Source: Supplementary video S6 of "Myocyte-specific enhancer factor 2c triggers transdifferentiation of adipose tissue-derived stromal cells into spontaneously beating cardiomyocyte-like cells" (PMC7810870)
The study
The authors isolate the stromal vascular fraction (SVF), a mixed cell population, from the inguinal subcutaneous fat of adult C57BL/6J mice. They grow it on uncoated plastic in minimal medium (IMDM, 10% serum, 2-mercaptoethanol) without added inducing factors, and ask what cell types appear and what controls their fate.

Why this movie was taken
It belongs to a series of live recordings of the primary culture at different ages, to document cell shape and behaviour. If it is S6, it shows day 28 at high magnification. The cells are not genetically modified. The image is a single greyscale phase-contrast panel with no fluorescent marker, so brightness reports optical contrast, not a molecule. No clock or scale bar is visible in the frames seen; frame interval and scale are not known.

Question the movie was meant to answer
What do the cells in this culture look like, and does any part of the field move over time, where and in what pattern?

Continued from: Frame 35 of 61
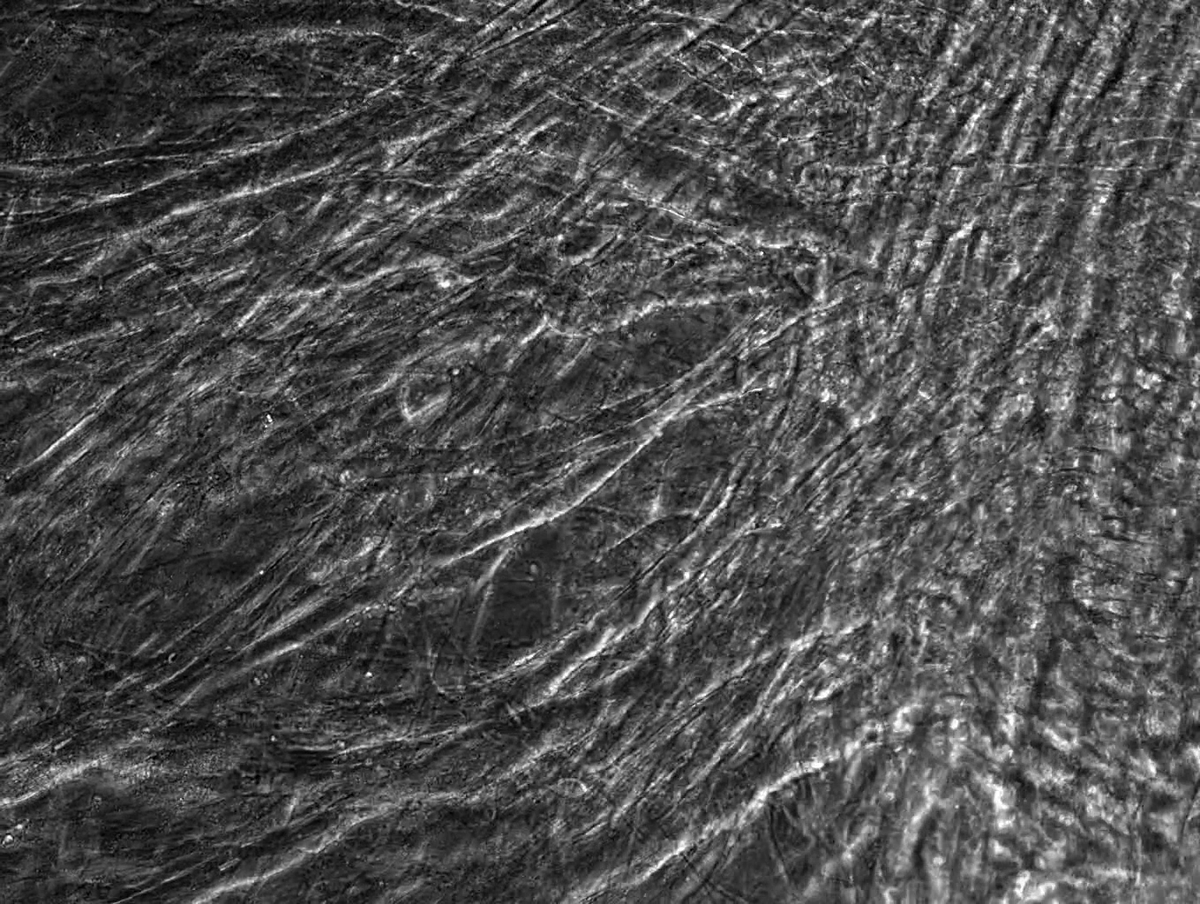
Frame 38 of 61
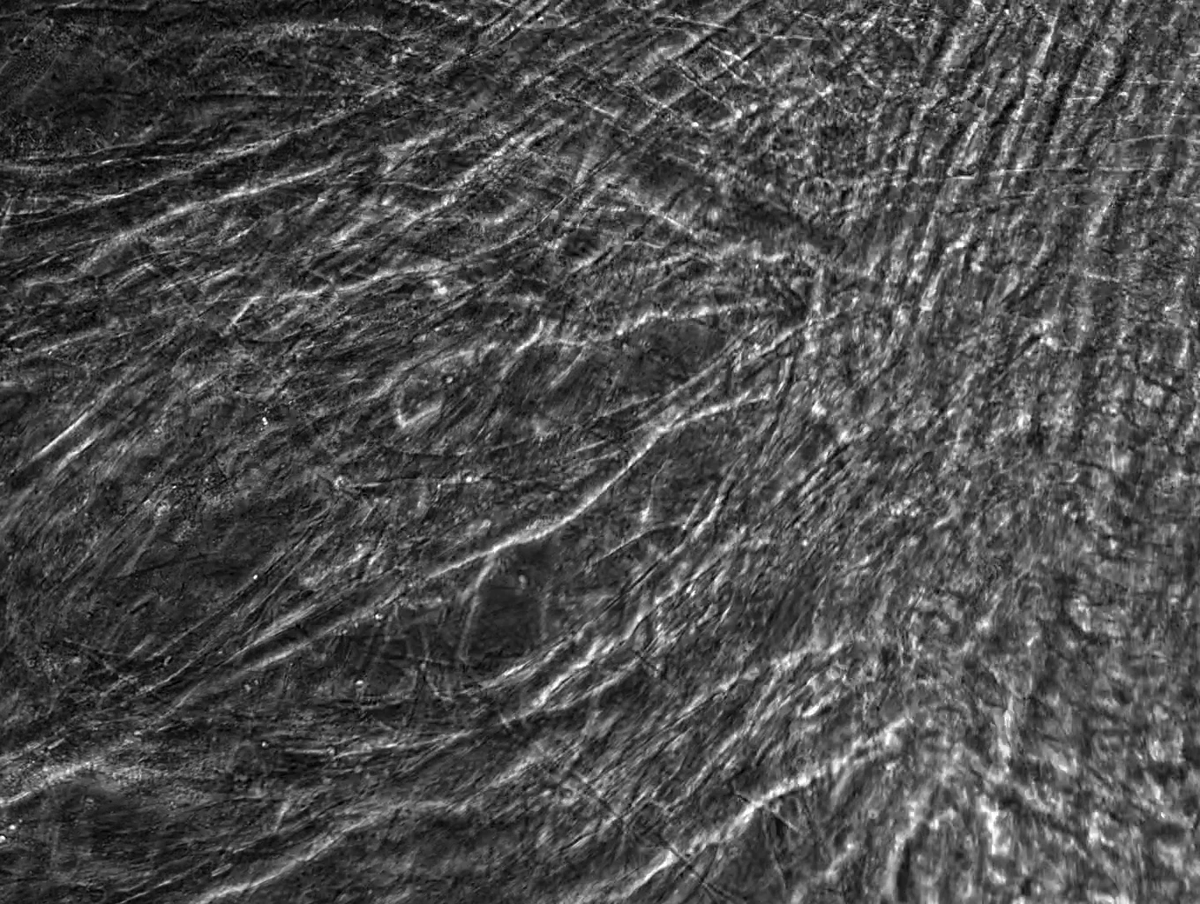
The contractile region is relaxing from its fourth twitch, and no new pull interrupts it. Recoil starts within a frame of the pull, so the shortening is not held: this looks like a single twitch rather than a fused, sustained contraction. The granular flank slides back along its long axis, away from the straight parallel bundles, carrying with it the inner end of the thick strand beside it. The oblique strands of the middle slide back too, their inner ends almost as far as the flank and their far ends much less. By frame 38 about three quarters of the pull is undone.

The pull took about two frames, and this return is spread over at least three and is still unfinished. That asymmetry fits rapid, calcium-triggered cross-bridge attachment, followed by slower calcium removal and elastic recoil of stretched cells and matrix. It would hold for several muscle types, so it does not settle identity. The last step equals two steps of the earlier recoils, so a sample was probably skipped and the cells need not be relaxing faster. The return follows the earlier route with neighbouring cells still in register, suggesting that repeated twitches are not visibly tearing or rearranging the sheet.

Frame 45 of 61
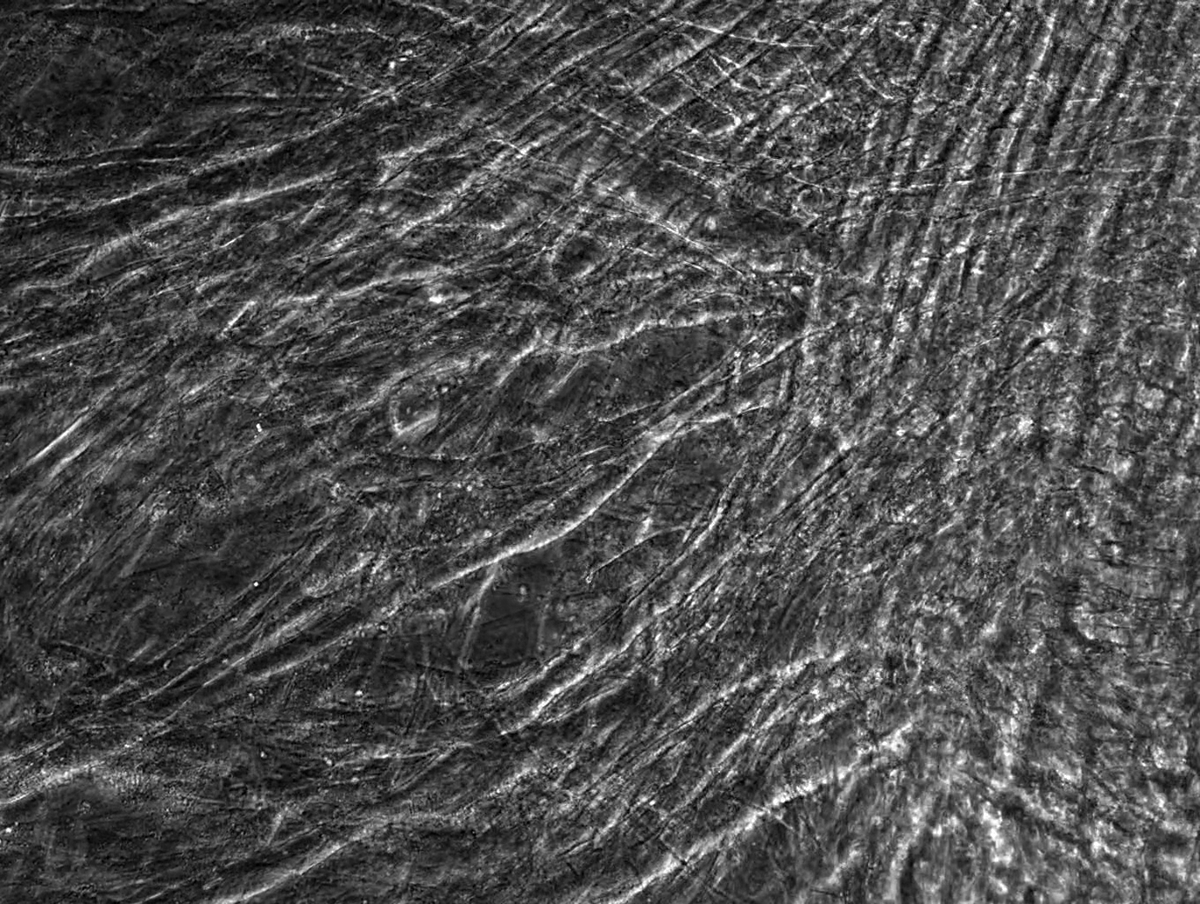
The sheet completes its recoil from the fourth twitch and then rests. The return is nearly over by frame 41, and the flank, the oblique strands and the straight bundles hold the same positions through frame 45, as expected once actomyosin force has fallen and stretched matrix again balances its anchors. The tissue stays sharp throughout this rest, with no sign of a new pull.

The recoil also shows how the load is shared. The thick central strand and the branch joining it slide back together with the thinner strands and the flank, by a similar amount at their inner ends, so the strands do not visibly slip past one another. They look like parts of one connected sheet, loaded at the flank and held toward their outer ends. Being carried in this way does not show whether a strand is passive: its shape is myotube-like, but only a change in its own length would point to contraction within it.

Every twitch so far has ended in a return close to the same resting position, so repeated shortening leaves no obvious lasting deformation. Quiet intervals remain uneven, with no steady pacemaker evident.

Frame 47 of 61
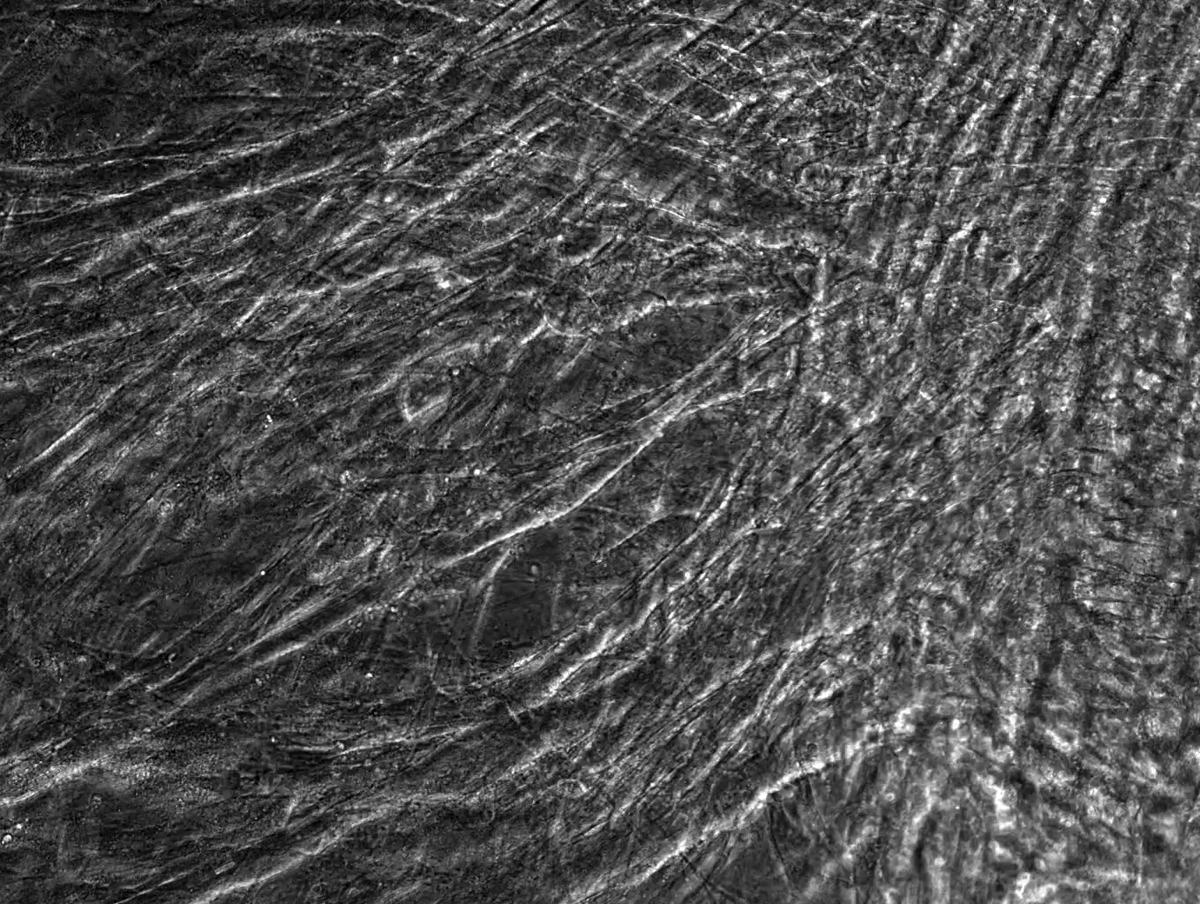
The contractile region fires a fifth time, about thirteen frames after the fourth, though samples skipped during the last recoil make the true gap somewhat longer. The sheet holds still through frame 46, then the granular flank and neighbouring strands jump toward the straight parallel bundles by frame 47. Gaps of about seventeen, six, ten and at least thirteen frames fit spontaneous, irregular triggering better than a steady pacemaker.

Displacement is largest in the lower, granular flank, smaller in the bundles, and faint in the far tissue. The steady gradient along bundles and flank means that both shorten, each by roughly 3%, so contractile cells probably lie along this whole column and haul on a sheet anchored elsewhere.

The thick central strand and its branch also shift toward the bundles, partly sideways. The strand's outer half is stretched by about 2%, as expected of tissue under load, while its inner half becomes about 2% shorter. That part could be contracting weakly, or could be squeezed by shortening neighbours, so the strand is neither clearly the motor nor clearly passive. Shared matrix or cell contacts probably pass the force outward along it.

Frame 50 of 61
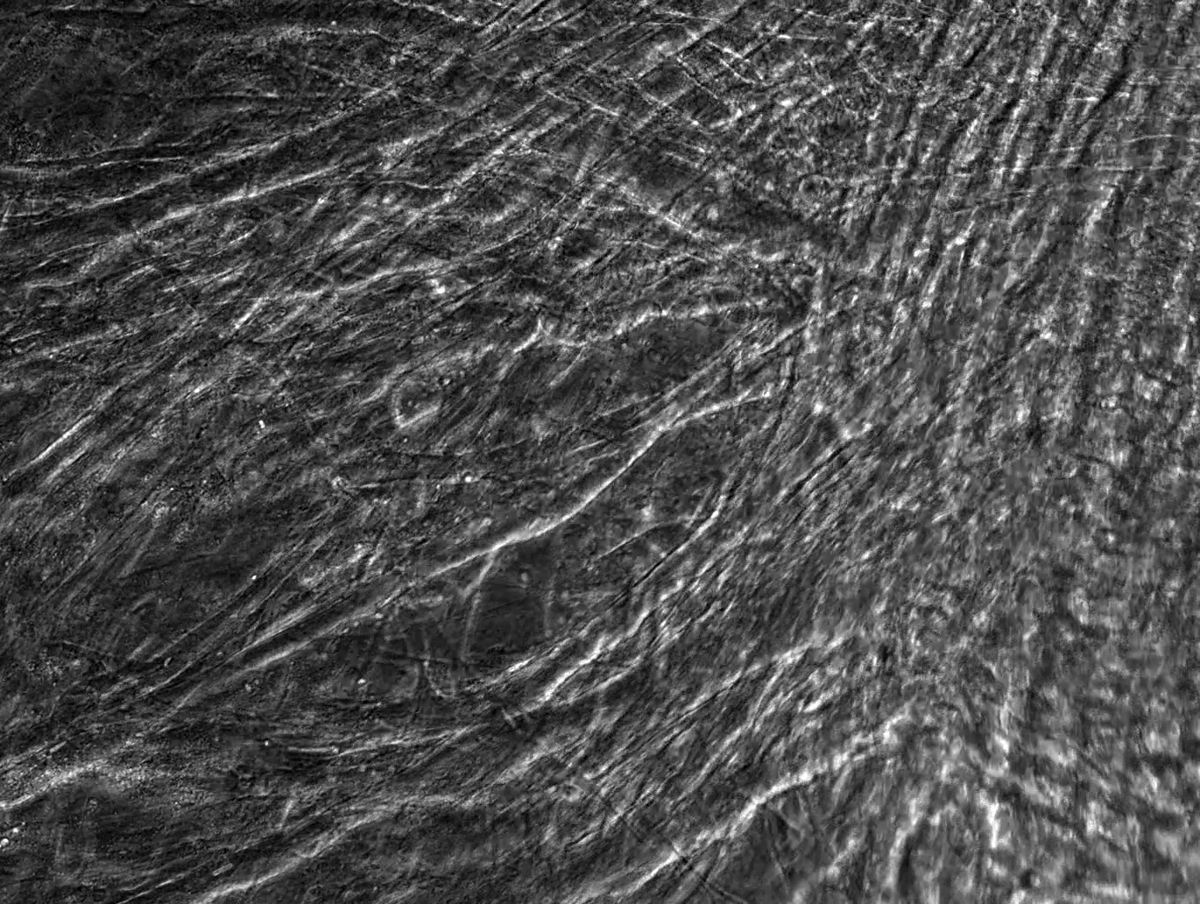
The contractile region holds its fifth pull briefly and then relaxes. The tissue creeps slightly farther toward the bundles at frame 48, begins to slide back at frame 49 and has undone about half the pull by frame 50, while the granular flank smears lengthwise. The flank and the thick lower strand move away from the straight bundles, and the central strand and nearby middle tissue follow, so this is recoil rather than a sixth pull.

A short plateau followed by a faster return fits force that persists while calcium stays raised, then falls as calcium is pumped away and cross-bridges detach, letting stretched cells and matrix spring back. The third twitch had the same shape, with a hold of about one frame and a gentle start to its return. The larger last step here is about twice an earlier step, which a skipped sample would explain, so it is not evidence that this relaxation is faster.

The fine crosswise lines on the flank blur as it moves. Motion and compression explain this adequately, so it does not revive the idea that contraction creates them.

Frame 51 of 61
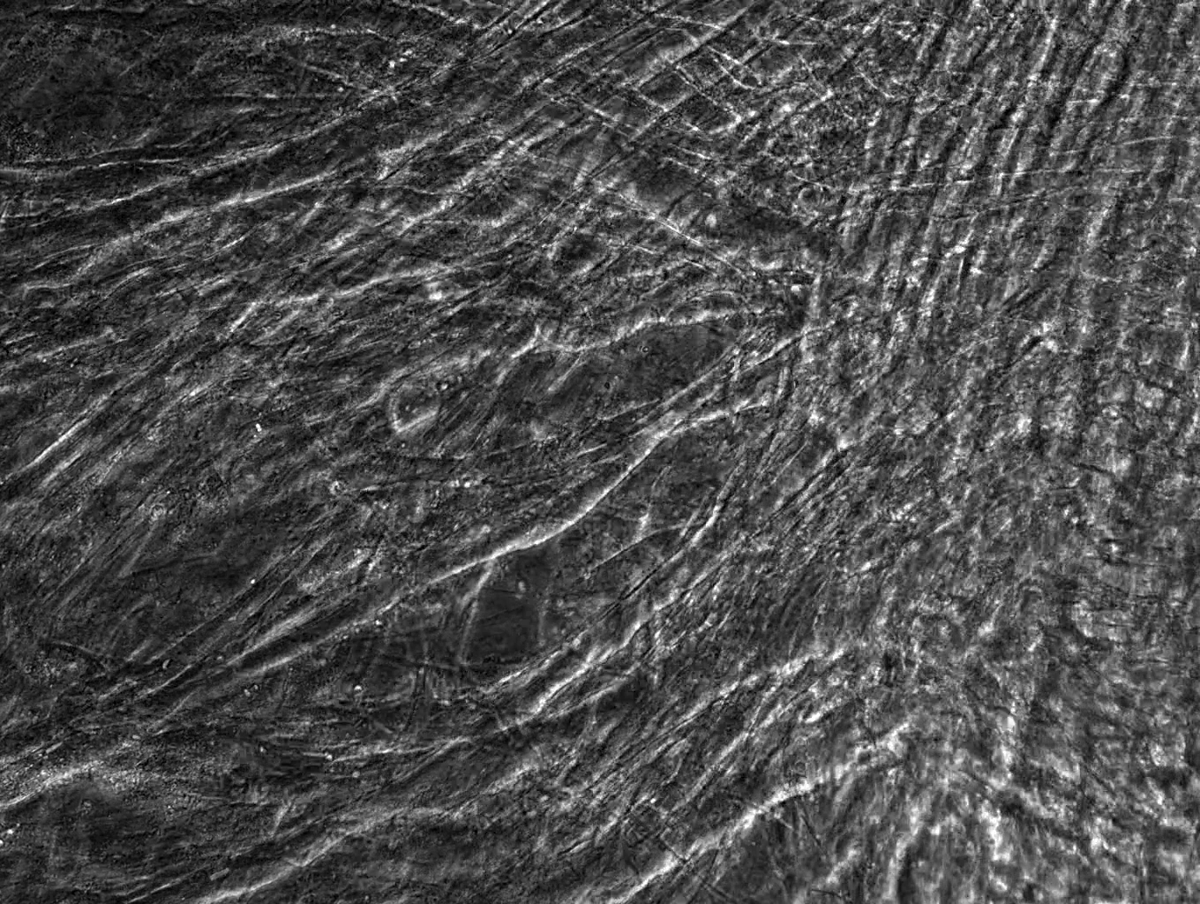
The contractile region has almost finished relaxing from its fifth twitch. Between frames 50 and 51 the granular flank and the inner end of the thick lower strand slide back nearly to rest, leaving less than a tenth of the pull. The inner end of the central strand follows by a somewhat smaller amount, and its outer part and the far tissue by less again. The flank loses much of its lengthwise smear and regains cell-scale detail, as expected if most actomyosin cross-bridges have detached and the stretched matrix is close to balance with its anchors.

This one step covers what took about four frames in the earlier recoils. Because other steps of this same return matched them, skipped samples are more likely than a sudden speeding of calcium removal, and frame counts no longer give reliable durations. The route is unchanged: motion grows from the anchored tissue toward the lower flank, so the same mechanical linkage is being loaded and unloaded each time.

The fine crosswise lines sharpen again, which fits persistent folds, fibres or cell edges blurred by motion rather than contraction buckles.

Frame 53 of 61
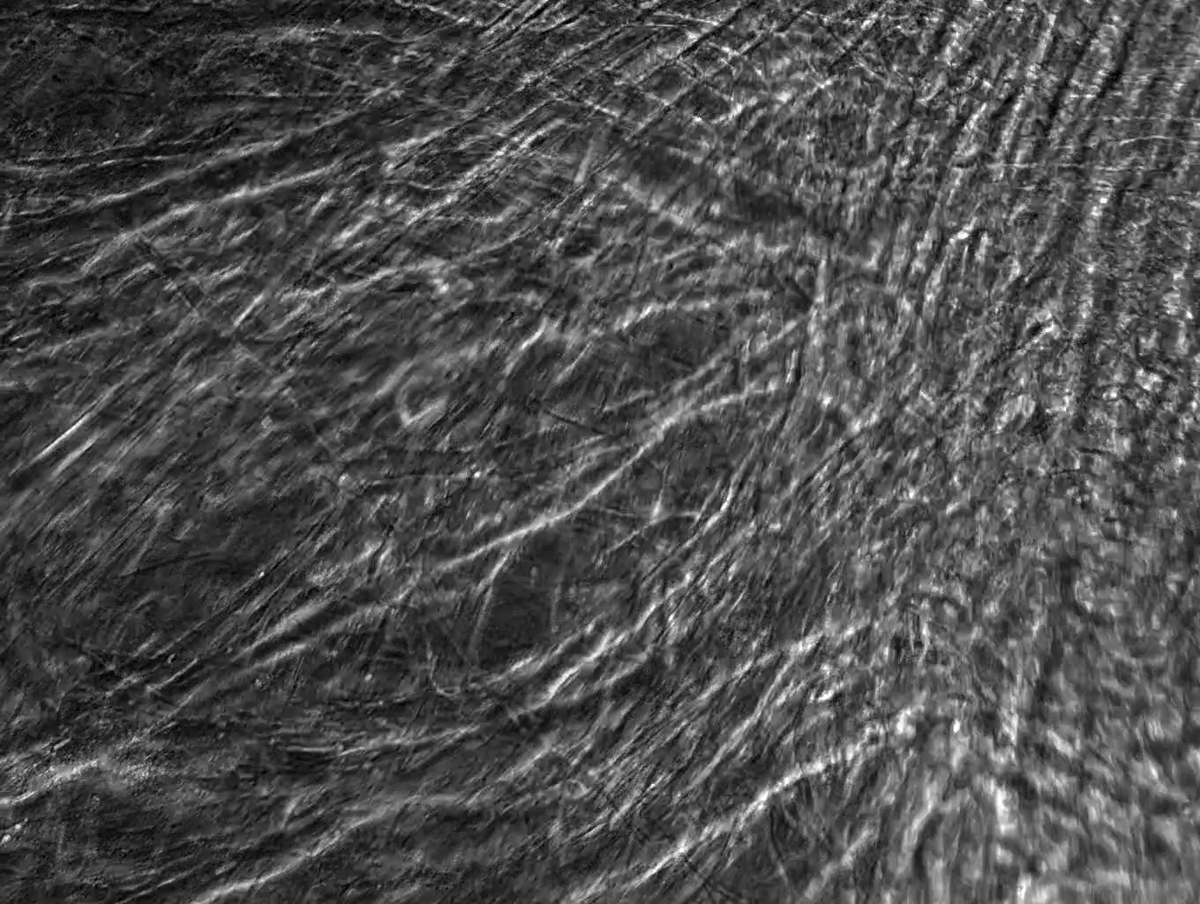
The contractile region fires a sixth time. Recoil from the fifth twitch was complete by frame 52, where the sheet lies at rest. By frame 53 the lower granular flank has smeared, and the inner ends of the central and thick lower strands have jumped toward the straight parallel bundles. The bundles' upper part and the far tissue move much less, so the pull follows the established route.

This twitch comes six frames after the fifth in the file, but samples seem to be missing from that recoil, so the true gap was probably about twice as long. It therefore does not by itself show rapid refiring; the third twitch, which began before recoil was complete, remains the better evidence that the cells recover excitability quickly. The intervals still show no steady beat.

The central strand is again stretched along its outer half and becomes slightly shorter toward its inner end, so it may be partly contractile or simply squeezed by its neighbours. Bundles and flank again shorten together. Whether their cells are skeletal-, cardiac- or smooth-muscle-like remains unresolved.

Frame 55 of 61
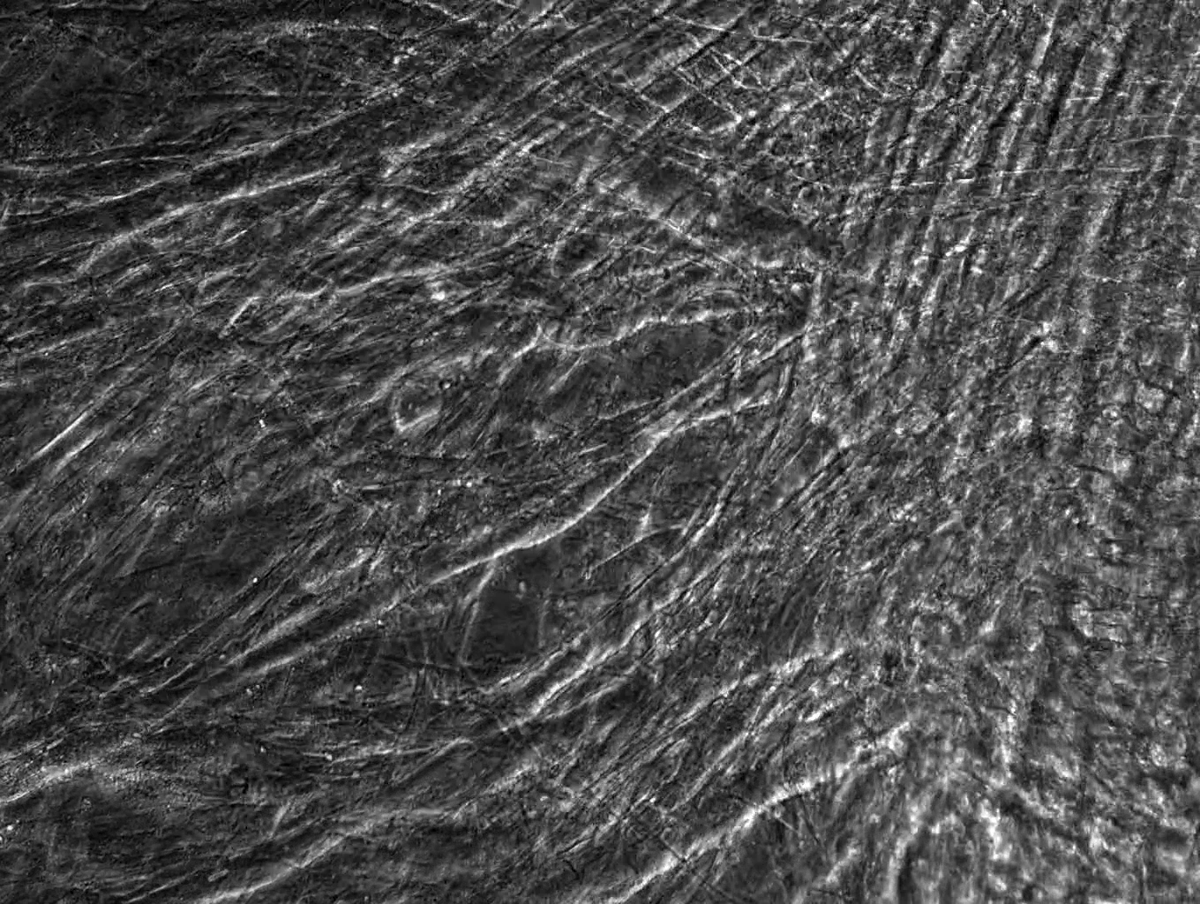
The contractile region relaxes from its sixth twitch, and no seventh pull interrupts it. At frame 54 the tissue has already given back about a quarter of the pull seen at frame 53, and by frame 55 it is nearly at rest, with only about a tenth remaining. The granular flank and the inner ends of the central and thick lower strands slide away from the straight parallel bundles, while the outer parts of the strands and the far tissue shift much less.

No hold is visible, but the flank was still smeared at frame 53, so the peak may have fallen between frames. The large step between frames 54 and 55 covers about four steps of the earlier recoils, most simply because samples are missing there. Relaxation therefore looks normal and nearly complete, as expected when calcium is cleared, cross-bridges detach and the stretched matrix draws the sheet back.

The granular flank regains cell-scale detail and its fine crosswise lines, which suggests slower tissue movement, though video compression may add to the sharpening. The strands return without visible tearing or sideways rearrangement, so they remain elastically coupled to the contractile cells.

